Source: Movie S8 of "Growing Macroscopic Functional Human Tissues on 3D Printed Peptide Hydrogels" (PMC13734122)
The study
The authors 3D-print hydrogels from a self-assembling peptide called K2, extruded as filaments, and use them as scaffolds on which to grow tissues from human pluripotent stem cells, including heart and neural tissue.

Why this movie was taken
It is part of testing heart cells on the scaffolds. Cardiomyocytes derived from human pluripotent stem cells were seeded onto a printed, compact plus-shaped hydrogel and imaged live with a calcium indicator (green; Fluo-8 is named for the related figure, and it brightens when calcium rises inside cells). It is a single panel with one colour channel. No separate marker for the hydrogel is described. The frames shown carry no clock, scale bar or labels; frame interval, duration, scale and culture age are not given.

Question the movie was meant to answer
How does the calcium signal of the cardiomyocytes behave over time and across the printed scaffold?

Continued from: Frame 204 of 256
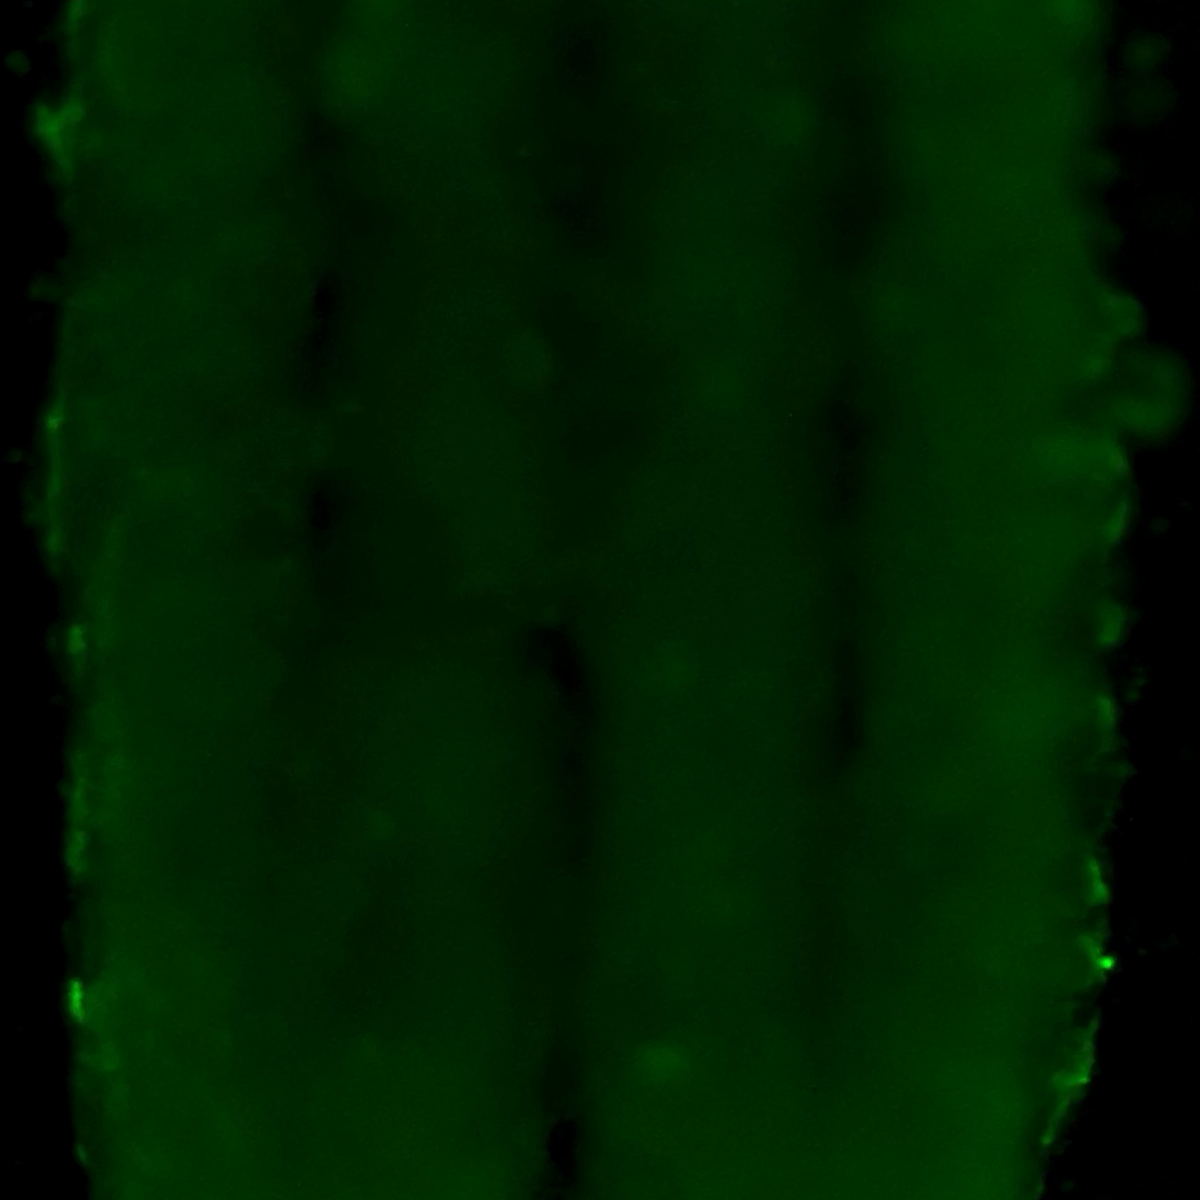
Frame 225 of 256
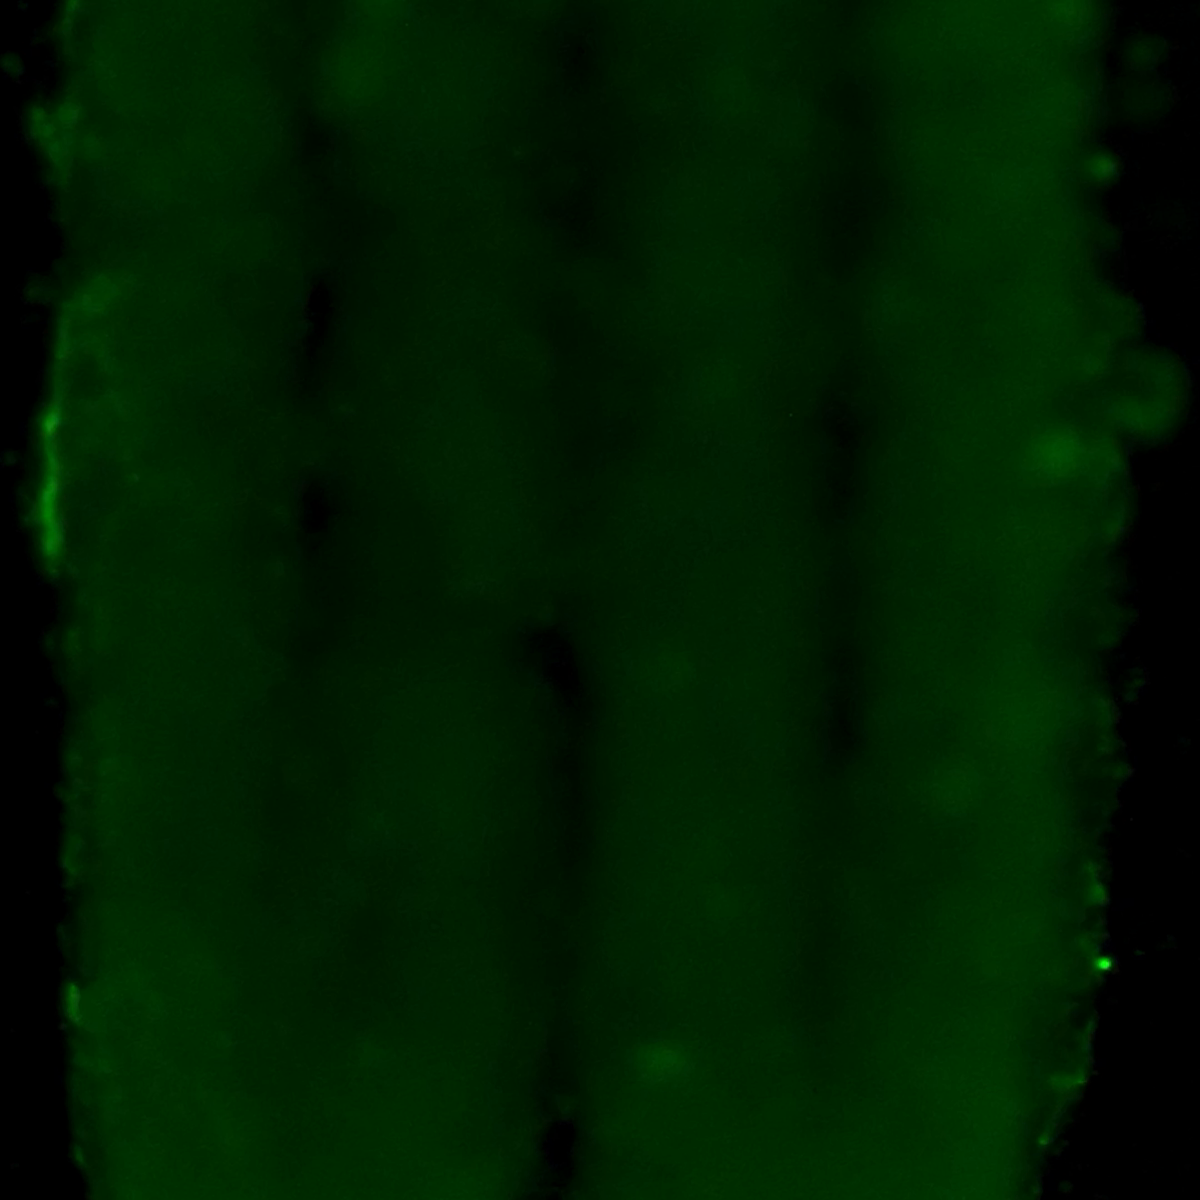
The first strip fires its fifth beat while the rest of the print is at rest. Its calcium stays low through frame 211, rises steeply by 215 and holds near its peak through 225. The interval is about 50 frames, within the 47 to 50 of earlier beats, so the local pacemaker is steady. The same adjoining sheet lights up around the same darker gaps, so one stable coupled patch is again recruited.

The filaments and the opposite margin finish clearing calcium and have not fired at least ten frames later, as in the fourth beat, so the early short lag has not returned. The branched cell just inside that margin brightens by about 220, soon after the strip, and the round cell further along the margin does so too; both are some 55 to 60 frames after their previous rises, again keeping their own rhythm. The late clump has recovered by 225.

The edges and seams stay still throughout the strip's sustained high calcium, which supports the print-wide network, not the strip, as the main source of visible pull.

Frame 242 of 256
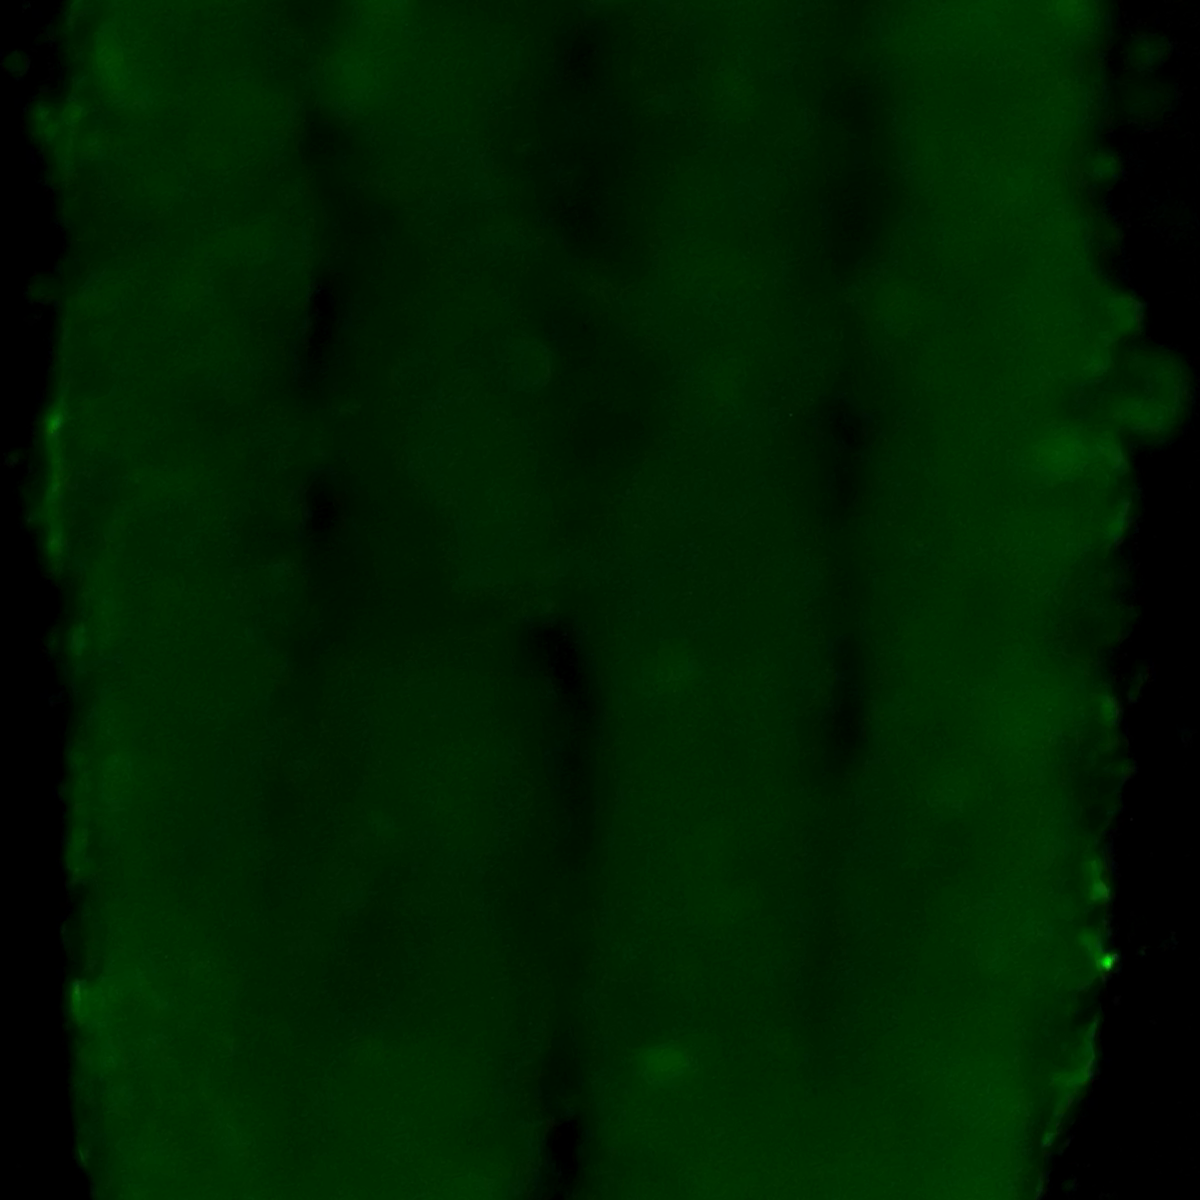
The print-wide network starts its fifth beat while the first strip recovers. The strip's calcium falls gradually from about frame 228, its adjoining sheet fading with it, as reuptake and extrusion again outpace release. By frame 242 all four filaments have gained 5 to 6%, together with clusters on the opposite margin and small groups along the strip's own margin. A rise shared by inner and outer filaments makes refocusing an unlikely cause, and shows one widespread network rather than two separate margins firing together.

This response trails the strip's upstroke by nearly 30 frames, after lags of about seven, 12, 11 and 25. A widening lag favours two weakly coupled or independent pacemakers drifting apart, the strip at about 49 frames per beat and the print at about 54 on average; progressively slower conduction could look similar.

The strip's edge, the neighbouring seam and the opposite margin begin to shift the same way only as the print-wide calcium rises, while the strip's calcium is falling. That fits the wider network supplying the pull.

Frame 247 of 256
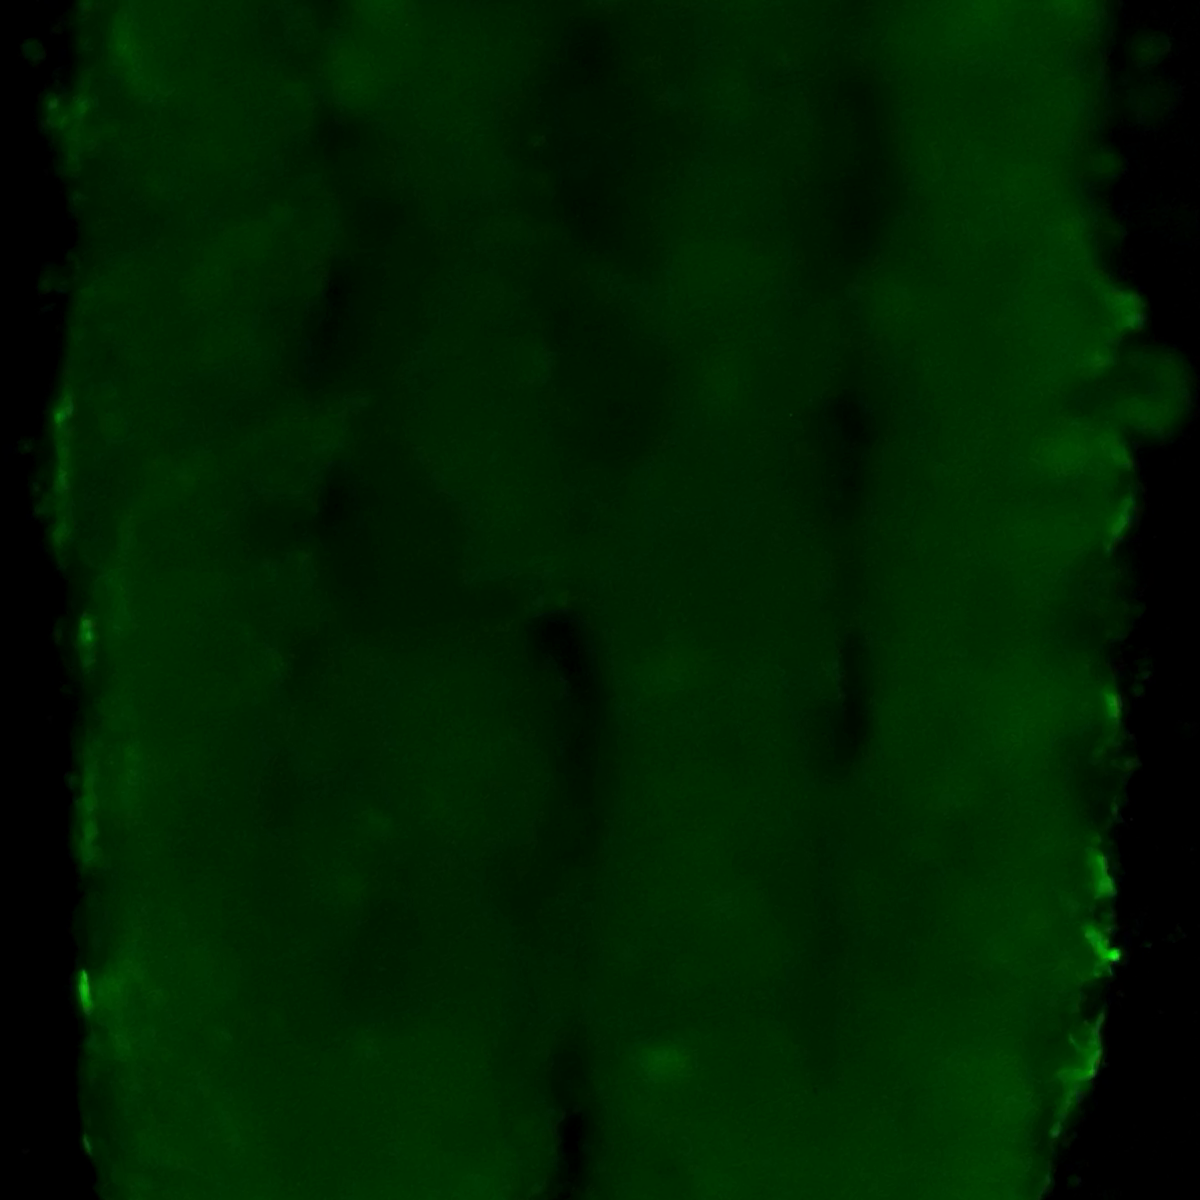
The fifth print-wide beat has built up, and the gel is clearly deforming with it. All four filaments have gained 11 to 12% over rest, the same as in every earlier beat, and the clusters on both margins are bright, while the strip itself stays weak and patchy. Calcium influx and release still exceed removal in these cells. Five beats of near-equal size mean that the network recruits about the same cells each time even though its interval varies.

The strip's edge is drawn inward by over 1% of the print's width and the neighbouring seam by nearly 2%, more than 30 frames after the strip's upstroke, which again points to the wider network as the source of pull. The lower opposite margin moves outward by somewhat less, with a slight lengthwise slide, and the rounded aggregate beside it moves less still. The same direction everywhere, but decreasing from the strip's side to the other, suggests the soft print is sheared or tilted and its middle slightly shortened; stage drift would move everything equally.

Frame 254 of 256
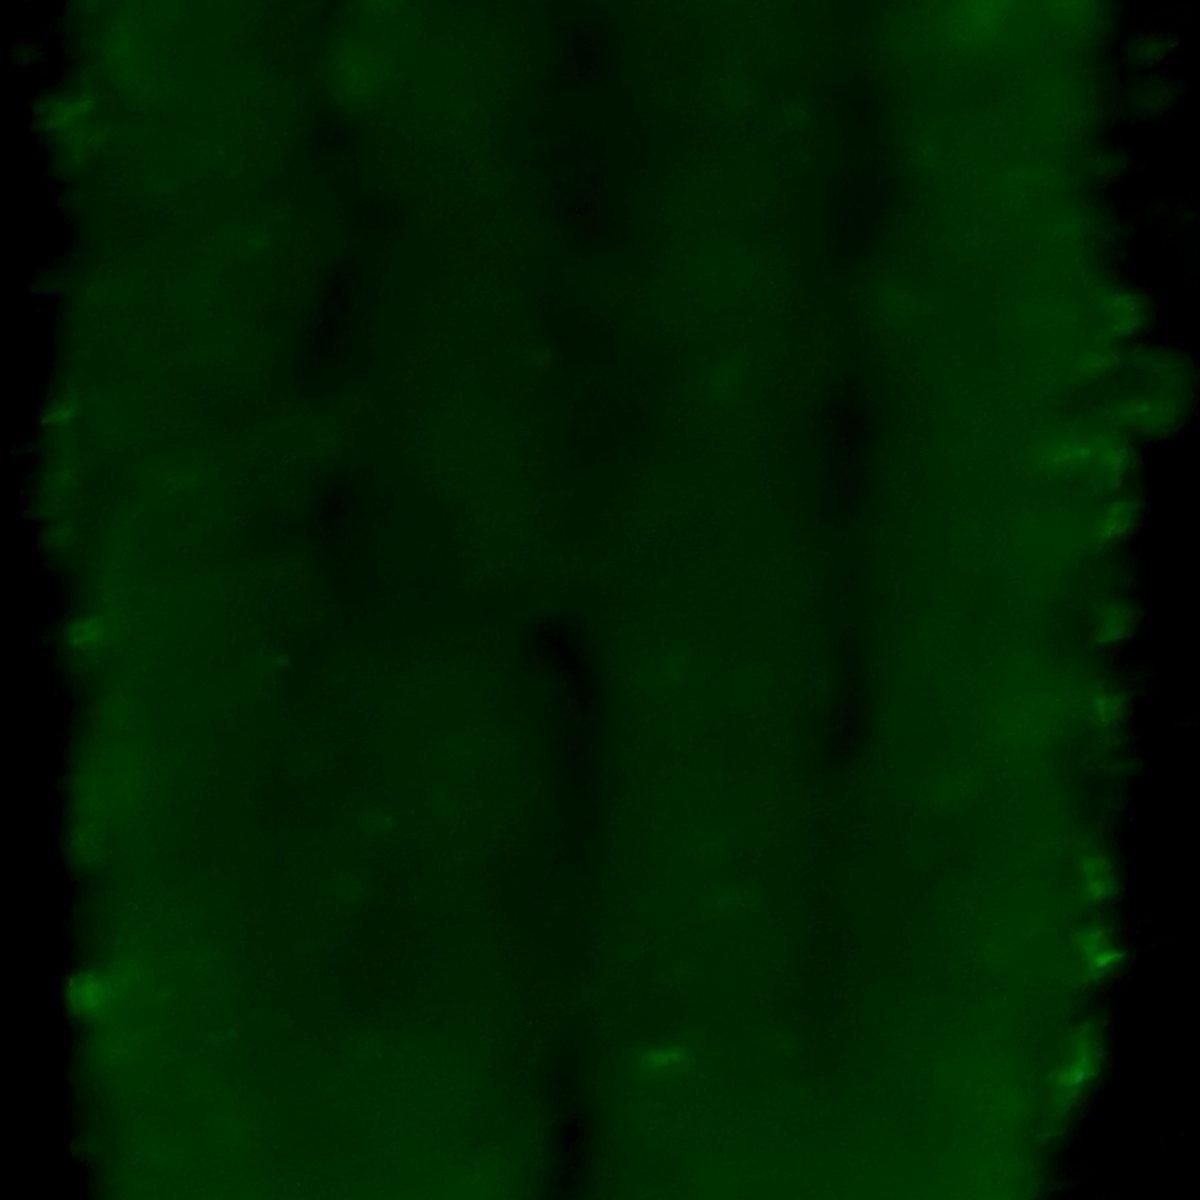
The print-wide network is clearing the calcium of its fifth beat. The diffuse signal of all four filaments falls from about frame 249 and has lost much of its gain by 254, with the clusters on the opposite margin and the small groups on the strip's margin dimming too. This is the same shared decay as before, with removal overtaking release. The focal plane is shifting back toward the upper surface at the same time: a spot on an inner filament becomes compact and brighter, part of the rounded aggregate sharpens and the compact spot on the opposite margin blurs. The dimming of small margin cells is therefore less certain than that of the broad filament signal.

The gel has begun to recoil. The strip's edge and neighbouring seam reach their furthest shift at about frame 249 and have moved back by roughly a third at 254, with the opposite margin following, so relaxation again trails calcium slightly. The strip remains weak; at its interval of about 50 frames, its sixth beat would fall after the recording ends.

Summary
Heart muscle cells cycle calcium with each beat. Influx and sarcoplasmic reticulum release raise it, SERCA and the sodium-calcium exchanger clear it, and gap junctions spread excitation; this is known from other work. This print shows two main rhythms. One patch along an outer filament fired five times, near frames 18, 68, 117, 163 and 213, every 47 to 50 frames, which suggests a stable local pacemaker. The rest of the print beat separately, near frames 25, 80, 128, 188 and 242: all four filaments gained 10 to 12% together, and the lower opposite margin about half. Each print-wide beat was followed by movement: the strip's edge shifted by about 1% of the print's width and the nearest seam by up to 2%, then both returned, or had begun to return when the recording ended. The strip firing alone moved nothing. A clump on the strip's margin (near 34, 90, 147 and 202) and single cells at the opposite margin kept other times. Focus shifted after about frame 53 and began returning near 254, which affects small spots more than the broad signal.

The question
Calcium rises and falls repeatedly over time, and most of the print does so as one tissue. In frames 30, 85, 130, 191 and 247 all four filaments and both margins are raised together, with no wave resolved because the picture renews only about every four frames. The exceptions are local: frames 72, 122, 170 and 220 show the strip active while the rest is quiet. Rates in seconds and propagation speed cannot be judged without a time base and faster sampling. On the inner filaments the signal is diffuse, so which cells carry it, and at what depth, needs other focal planes and a cardiomyocyte marker.

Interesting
1. The print's lag behind the strip was about 7, 12, 11, 25 and 29 frames, each uncertain by several frames. Two weakly coupled or independent pacemakers may be slipping apart, or conduction slowing. Confidence is high that the lag grew, low on cause. Pace one region and measure capture, with and without a gap-junction blocker.

2. The strip held high calcium for ten frames or more in later beats with no visible pull, while every print-wide rise was followed by movement. The print-wide network probably supplies the force, and the strip may be too small or weak to deform the gel. Confidence is moderate to high in the timing, lower on force. Track beads in the gel alongside calcium, then block myosin with blebbistatin.

3. A clump and at least two single cells beat about every 55 to 60 frames, out of step with the tissue around them. They may be poorly coupled cardiomyocytes; the clump could also be following the print late. Confidence is moderate in the rhythm, low in cause. Record faster, then stain for troponin T and connexin 43.

